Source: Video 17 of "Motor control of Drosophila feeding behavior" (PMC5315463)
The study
The authors use the proboscis, the feeding organ of adult Drosophila, as a model for a reaching-like movement. They map its muscles and motoneurons, and switch single motoneuron types on or off while filming the proboscis, often while touching sugar to the front legs.

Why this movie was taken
Most stimulations in the paper are judged from the side. Here a fly is filmed from above while sucrose is applied to the right front leg only. The paper's leg tests use 200 mM sucrose on flies 2-10 days old, mounted on a glass coverslip and recorded with a Canon EOS 60D at 25 or 50 frames/s. The genotype, feeding state and exact frame rate of this clip are not stated. It is ordinary colour video with no fluorescent marker and a single view. The sequence is shown first in real time, then in slow motion (0.32x speed), so many frames are repeats. There is no printed clock or scale bar in the frames seen.

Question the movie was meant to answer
When only one front leg is touched with sucrose, what does the proboscis do, as seen from above?

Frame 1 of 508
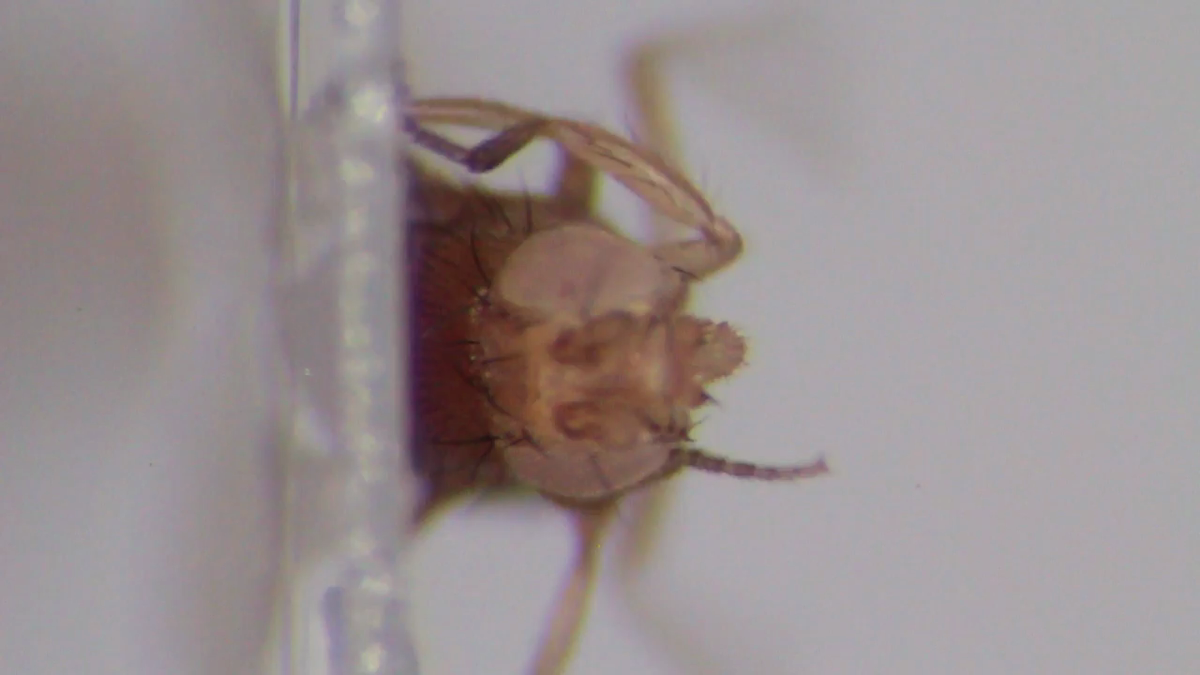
The system is the proboscis extension response, in which a fly that tastes sugar with its feet reaches out its feeding organ. Known from other work, sugar-sensing neurons in the taste bristles of the tarsi send axons to the central nervous system, and those signals reach the motoneurons of the subesophageal zone. These drive muscles that swing out the rostrum, unfold the haustellum and position and open the labella at the tip. Each side of the proboscis has its own set of muscles, so unequal left and right drive could in principle aim it sideways. Touching sucrose to the right front leg alone tests whether the fly makes a simple forward extension or a reach directed toward the taste.

At present the fly appears to be at rest. Its thorax is held at the coverslip and the head faces forward, with the antennae visible between the pale eyes. The proboscis is not extended: only a short, bristly part projects beyond the face, probably a maxillary palp or the edge of folded mouthparts. One front leg is bent back toward the coverslip. On the fly's right, a dark, segmented tarsus reaches forward, probably the leg to be stimulated. No sucrose is visible yet, so this is the unstimulated baseline.

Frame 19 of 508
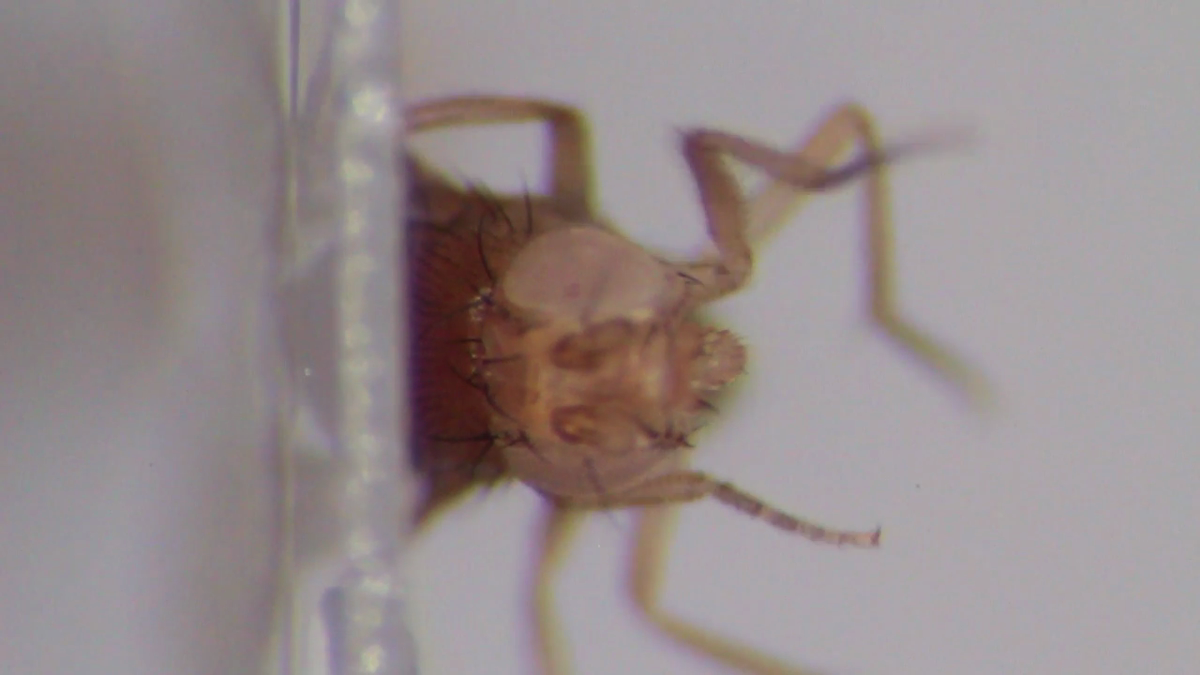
The fly is moving its legs actively while its feeding motor system stays quiet, so this is still the unstimulated baseline. The right front leg first swings outward, then returns and holds its tarsus forward. The left front leg stays folded back for most of the interval, then unfolds near the end and reaches forward. Legs farther behind, out of focus, sweep through wide arcs. These are probably spontaneous stepping or searching movements, driven by leg circuits in the ventral nerve cord and favoured by having no ground under the feet. A reaction to handling is also possible.

The proboscis stays retracted through all of this. The short bristly part below the antennae keeps its shape and position, with no sign of the rostrum swinging out. No sucrose is in view, so these movements are not evidence of a taste response. They do show that vigorous leg movement alone need not bring out the proboscis in this fly.

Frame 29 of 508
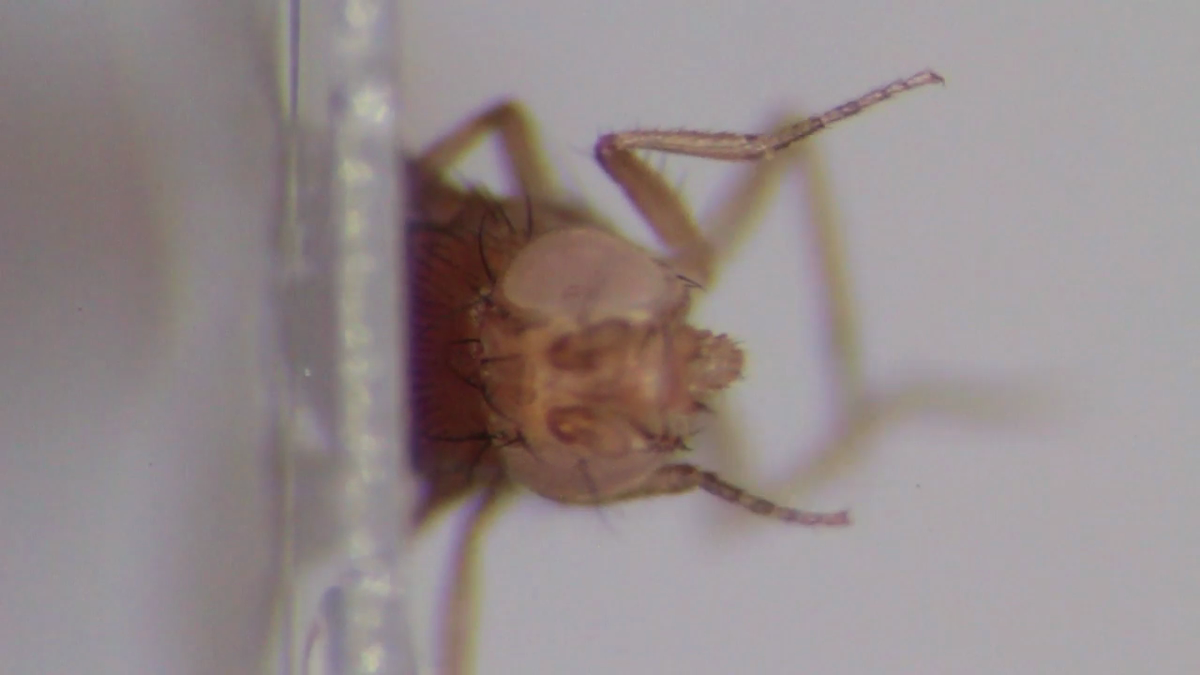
The fly is still in its unstimulated state: its leg motor circuits are active, while the muscles that extend the proboscis show no sign of being engaged. The left front leg finishes the unfolding begun earlier. Its femur swings outward from the body, its tibia and tarsus straighten forward, and it then holds a nearly fixed, spread posture. The right front leg stays forward but draws in slightly. Farther back, a blurred leg from the right side folds and sweeps inward beneath the head, so the legs are not all doing the same thing. This probably reflects separate control of each leg by ventral nerve cord circuits during searching or struggling without ground contact.

The bristly mouthpart keeps its shape and position on the face, with no swing of the rostrum. Because no sucrose has appeared near either tarsus, this quiet proboscis says nothing yet about taste sensitivity. Both front tarsi are now held clear and well apart, so touching only the right one would be possible.

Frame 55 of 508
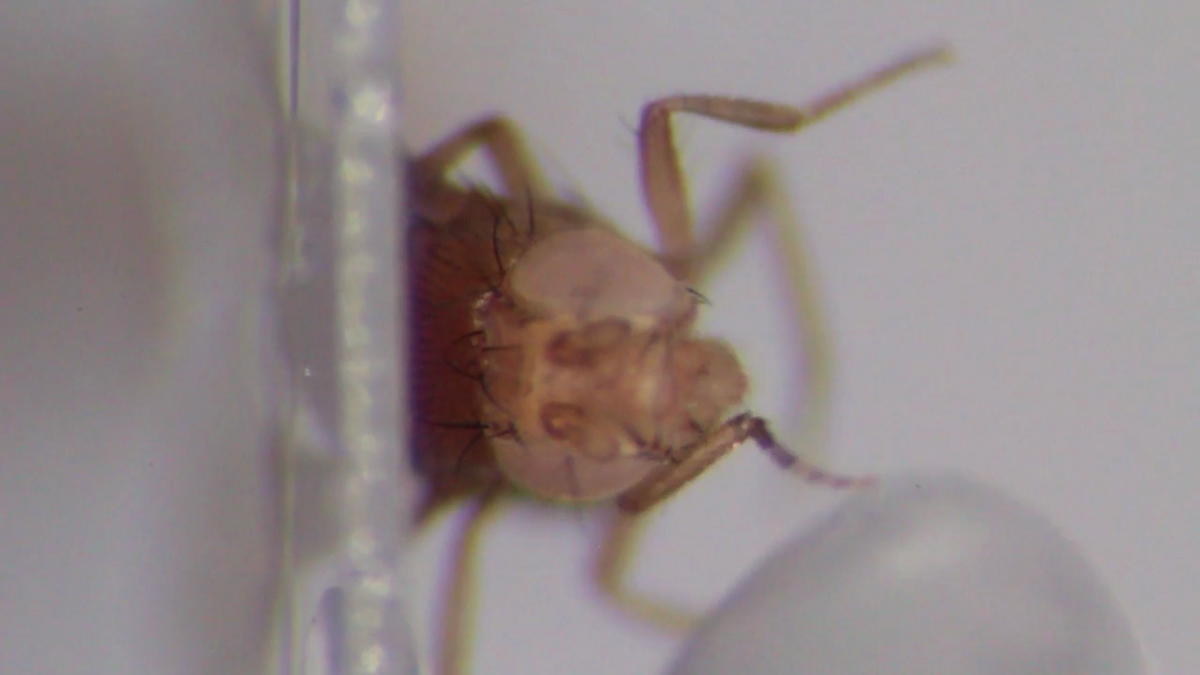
The fly now receives its stimulus, and the feeding motor system begins to respond after a short delay. A liquid drop, presumably the sucrose, enters on the fly's right, and its edge meets the tip of the right front tarsus while the left front tarsus stays well clear. The mouthparts keep their resting outline for about five frames of this contact, then swell within one frame into a smoother, rounder projection below the antennae. This is probably the rostrum starting to swing forward as its protractor muscles contract; the haustellum and labella are not yet visibly extended, so no sideways aim can be judged. The delay, roughly 0.1-0.2 s if the clip was recorded at the paper's usual rates, leaves time for signals to travel from the leg to the brain and back to the muscles.

Just before the swelling, the right front leg also swings inward, bringing its tibia in front of the face while its tarsal tip stays at the drop. This could be a leg response or displacement by the drop, which advances at the same moment. The order fits sugar-evoked drive, but touch alone could contribute. An out-of-focus right leg overlaps the drop from a few frames earlier, so contact with a second leg cannot be excluded.

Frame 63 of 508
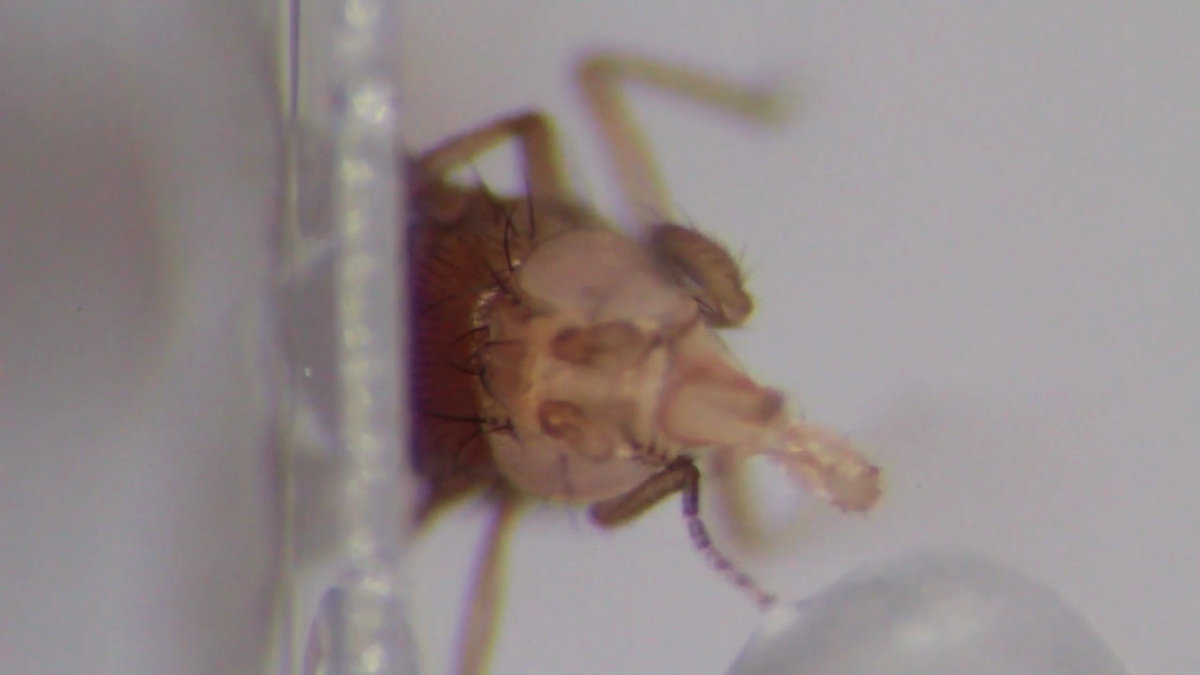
The fly now makes a full proboscis extension, and it is a sideways reach toward the stimulated leg rather than a straight forward one. The rostrum swings out and the haustellum unfolds within about four frames. The tip is carried to the fly's right until it lies right beside the tarsal tip and drop, about 30 degrees off the midline of the face. The antennae and eyes keep nearly the same positions, so the proboscis itself is turning, not the head. The rostrum angles modestly rightward and the haustellum continues that aim. One-sided taste input probably drives the left and right proboscis muscles unequally, though the muscles cannot be seen.

The reach is strongest to the side at first: as the drop and right tarsus shift away, the proboscis keeps lengthening while its aim already eases by a few degrees toward the midline, so it is not tracking them. The tarsus draws the drop's surface into a small peak as they separate, which shows that this foot really was wetted. Clear labellar spreading or drinking is not visible. The left front leg quickly folds back beside the left eye during extension, perhaps a coordinated leg response. The overlapping leg from farther back is also on the right, so it would not undermine the side bias.

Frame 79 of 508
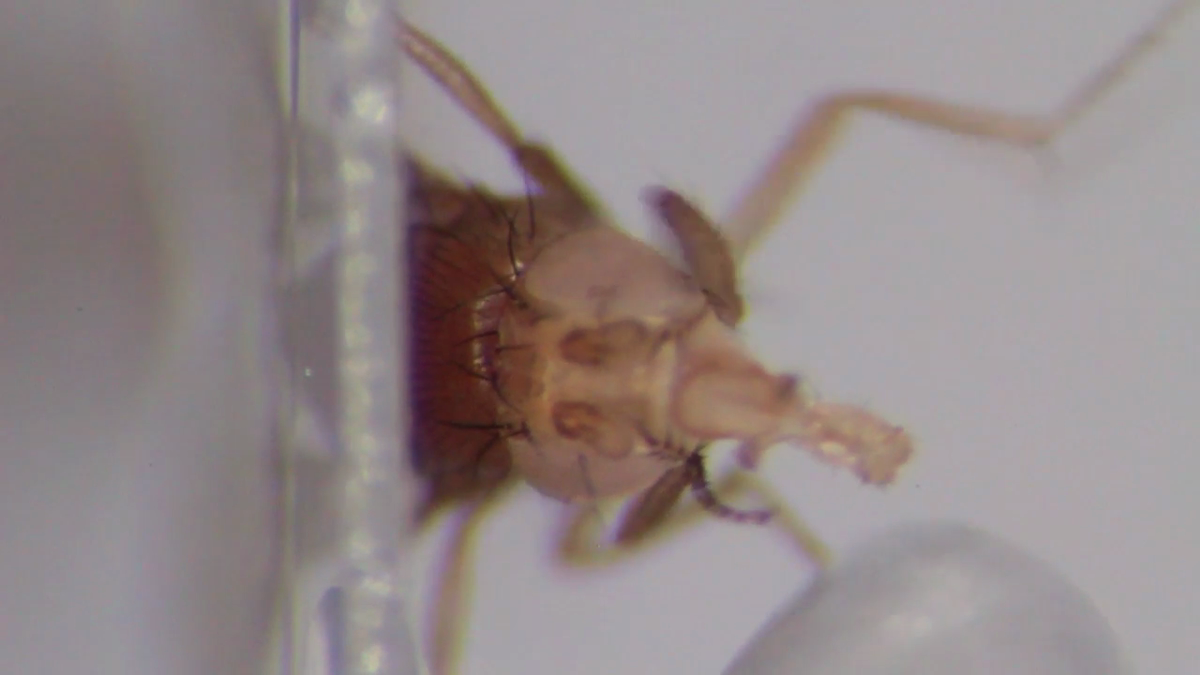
The fly holds its proboscis extended toward the stimulated side, although its right front tarsus loses the drop almost at once. The liquid neck between them breaks, the tarsus curls back toward the mouthparts, and two or three frames later a paler right leg from farther back reaches the drop and stays at its edge. Motor drive may therefore be sustained by sugar left on the wetted front tarsus, by new taste input from the second leg, or by persistent central activity. This stretch no longer tests front-leg taste alone.

The rostrum stays protracted, but the haustellum gradually swings back toward the midline, from about 26 to 16 degrees off it, while its tip moves slightly farther forward. The left–right imbalance in muscle drive is probably easing while extension drive persists, suggesting that aim and extension can be adjusted separately. The slight forward head shift comes mostly after the aim has eased, so it does not explain the change. There is no contact with the drop, so no drinking.

The left front tarsus flicks forward and refolds again and again, about every three or four frames. This is a rhythmic leg movement running beside a steady proboscis; the legs behind it straighten.

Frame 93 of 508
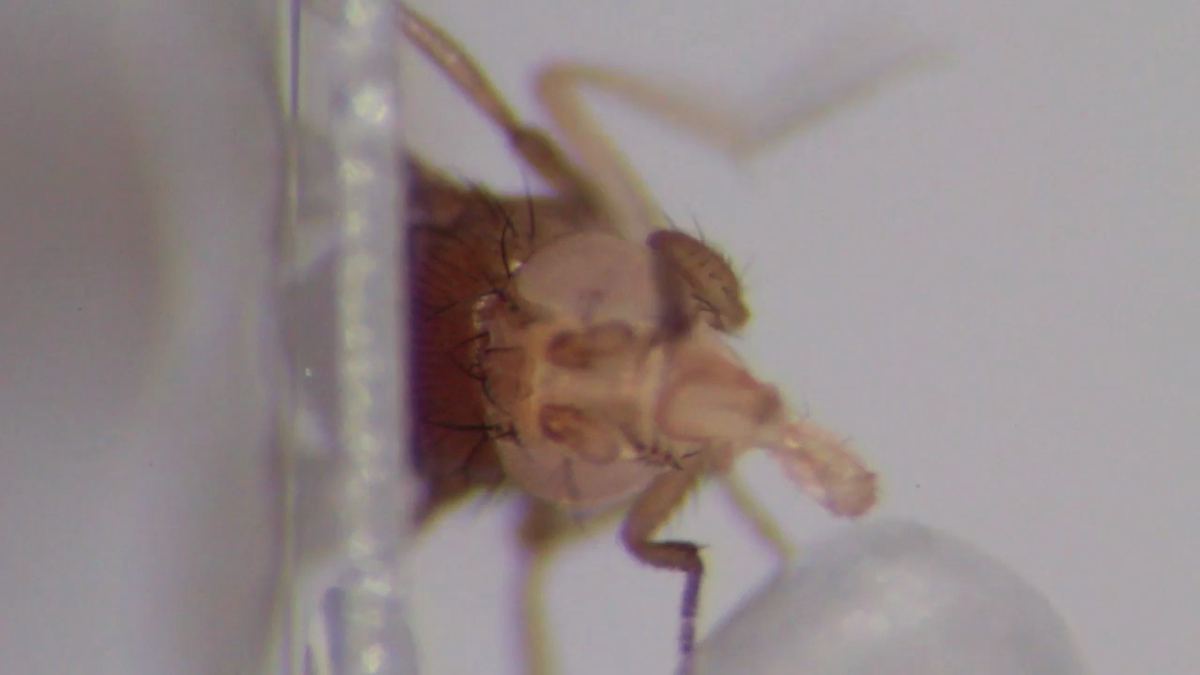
The fly re-aims its extended proboscis toward the stimulated side, after first holding it in the more central position it had drifted to. During the hold the tip splits for a few frames into two rounded lobes and then closes again, probably the labella opening briefly while clear of the liquid. Soon afterward, within about two frames, the rostrum tilts rightward and the haustellum turns further, from about 15 to 30 degrees off the midline, bringing the tip close to the drop. The head draws back slightly as this happens, too little to explain the turn. This is probably renewed left–right imbalance in proboscis muscle drive, on top of sustained extension.

The right front leg starts to swing away from the mouthparts in the same step, but its tarsus reaches the drop's edge only after the proboscis has turned. Fresh contact by that foot is therefore unlikely to be the trigger; a motor command shared by leg and proboscis fits better. The paler right leg stays at the drop throughout, so onset of its contact does not explain the turn either.

The left front tarsus keeps flicking, several times lying along the rostrum. It has already lifted away when the turn begins, so it does not push the proboscis over. A small gap to the drop remains, so there is still no drinking.

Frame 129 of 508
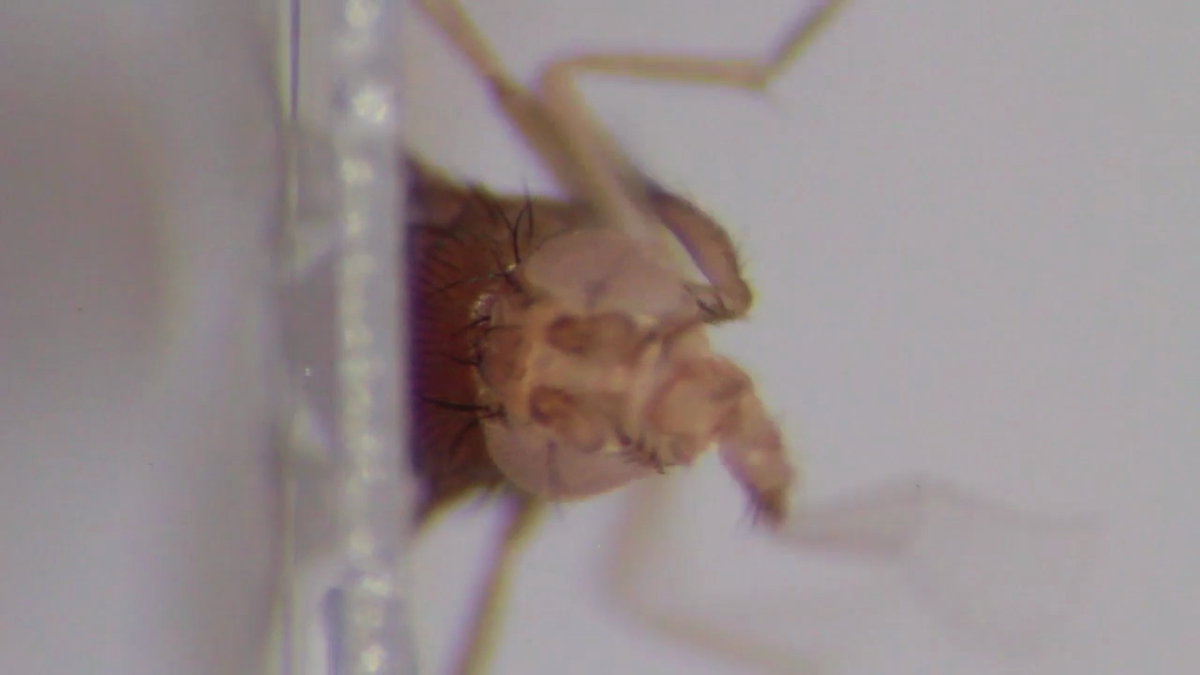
The fly repeats its reach in cycles on the stimulated side, then pulls the proboscis partly in as the drop leaves. With the right front tarsus and the paler right leg still at the drop, the tip parts into two lobes, probably the labella opening, closes, and the haustellum swings sharply further right to nearly 50 degrees off the midline. It then re-extends forward with the lobes parted again. This sequence comes round three times, the bends about ten frames apart. A central rhythm probably modulates side drive, extension and labellar opening on top of sustained sugar input, perhaps as repeated attempts to find the liquid. The tip comes to the very edge of the drop, but drinking is not clear. The left front tarsus keeps flicking forward every four or five frames, including at the start of each bend.

The last bend and the shortening of the rostrum begin while both right legs still touch the drop, so its departure a few frames later did not start the pull-back. Falling protractor drive, active retraction, or both could produce it, and this time no re-extension follows. A dark-tipped, bristly segment lies across the end of the haustellum in the last frame, probably the right front leg, which has just folded in beneath it.

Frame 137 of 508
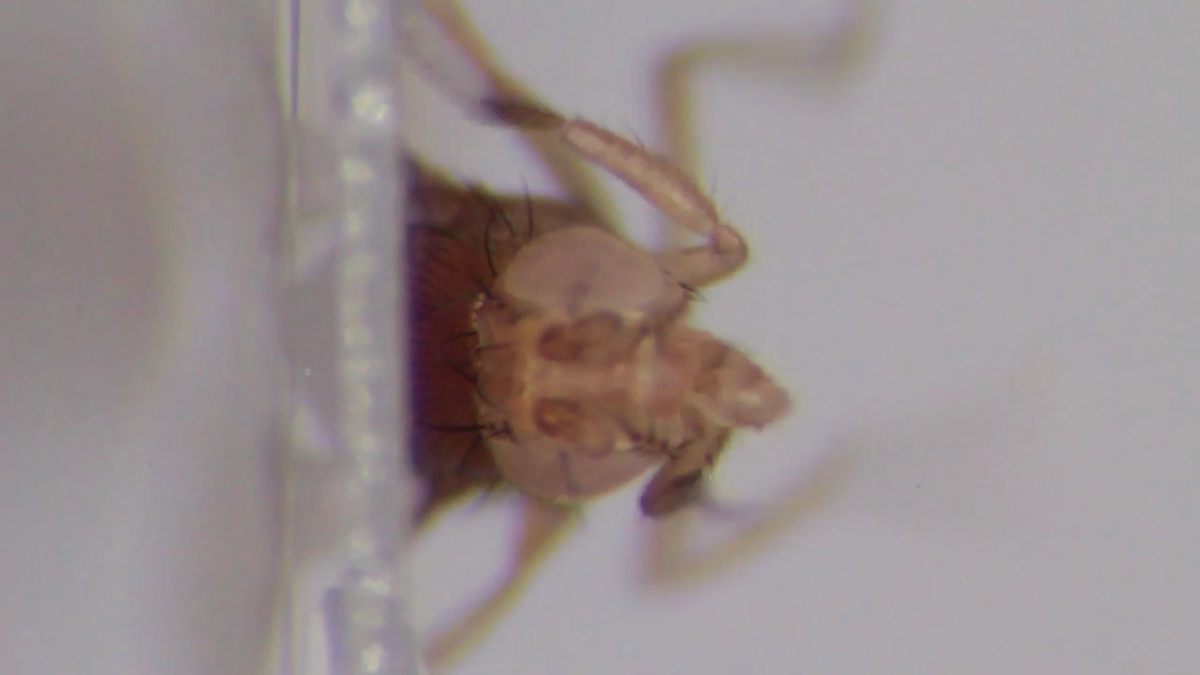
The fly keeps its proboscis out after the drop has gone, but its aim relaxes from the stimulated side back almost to the midline. The haustellum turns quickly at first, then more slowly, and ends pointing nearly straight ahead, with the head almost still. The left–right imbalance in muscle drive is therefore probably fading faster than extension drive. Passive recoil, or a release from the right foreleg lying alongside, could contribute. The remaining extension may reflect sugar residue on the right tarsus or persistent central activity.

The leg and proboscis now separate: the bristly, dark-tipped part seen earlier was the right front leg beneath the haustellum, so the earlier pull-back was at most partial.

That leg repeatedly flexes and extends its tarsus beside the proboscis, ending folded. The left front leg unfolds and refolds its tibia, and the legs behind sweep widely, probably renewed searching or struggling. With no drop in view, this is not drinking.

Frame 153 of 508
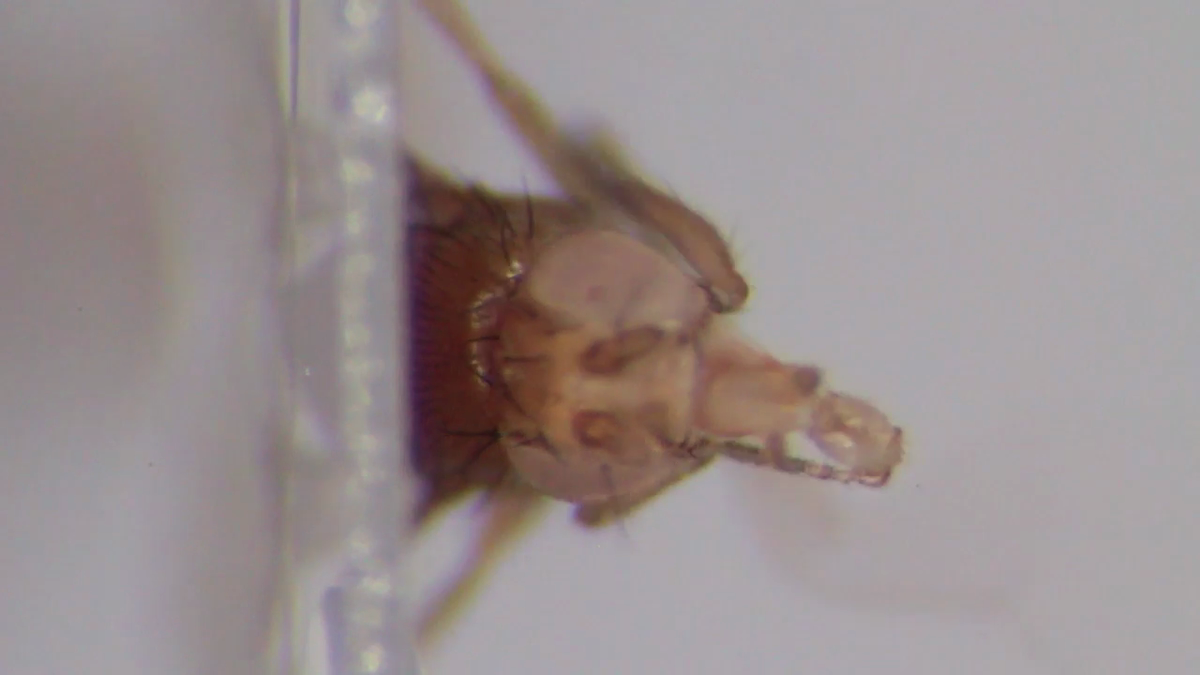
The fly drives its partly extended proboscis out again with no drop in view, bringing the labella together with its own right front tarsus. The near-midline pose holds at first. Then the rostrum lengthens and the haustellum straightens, pointing mostly forward with a slight rightward tilt. The right foreleg is still folded as this begins; only afterward does its tarsus straighten alongside the proboscis, so that movement did not start the extension. Residual sugar on the tarsus, or persistent central activity, probably renewed the protractor and extensor drive.

At the end the tip broadens into a rounded, open-looking outline, probably spread labellar lobes, and the tarsal tip lies against its right side. The fly may be sampling sugar from its own foot, but swallowing is not visible and the overlap could be only apparent. The head also moves forward and turns rightward, so unlike in earlier reaches, the neck now contributes to the aim. The left foreleg flicks and refolds without reaching the mouthparts.

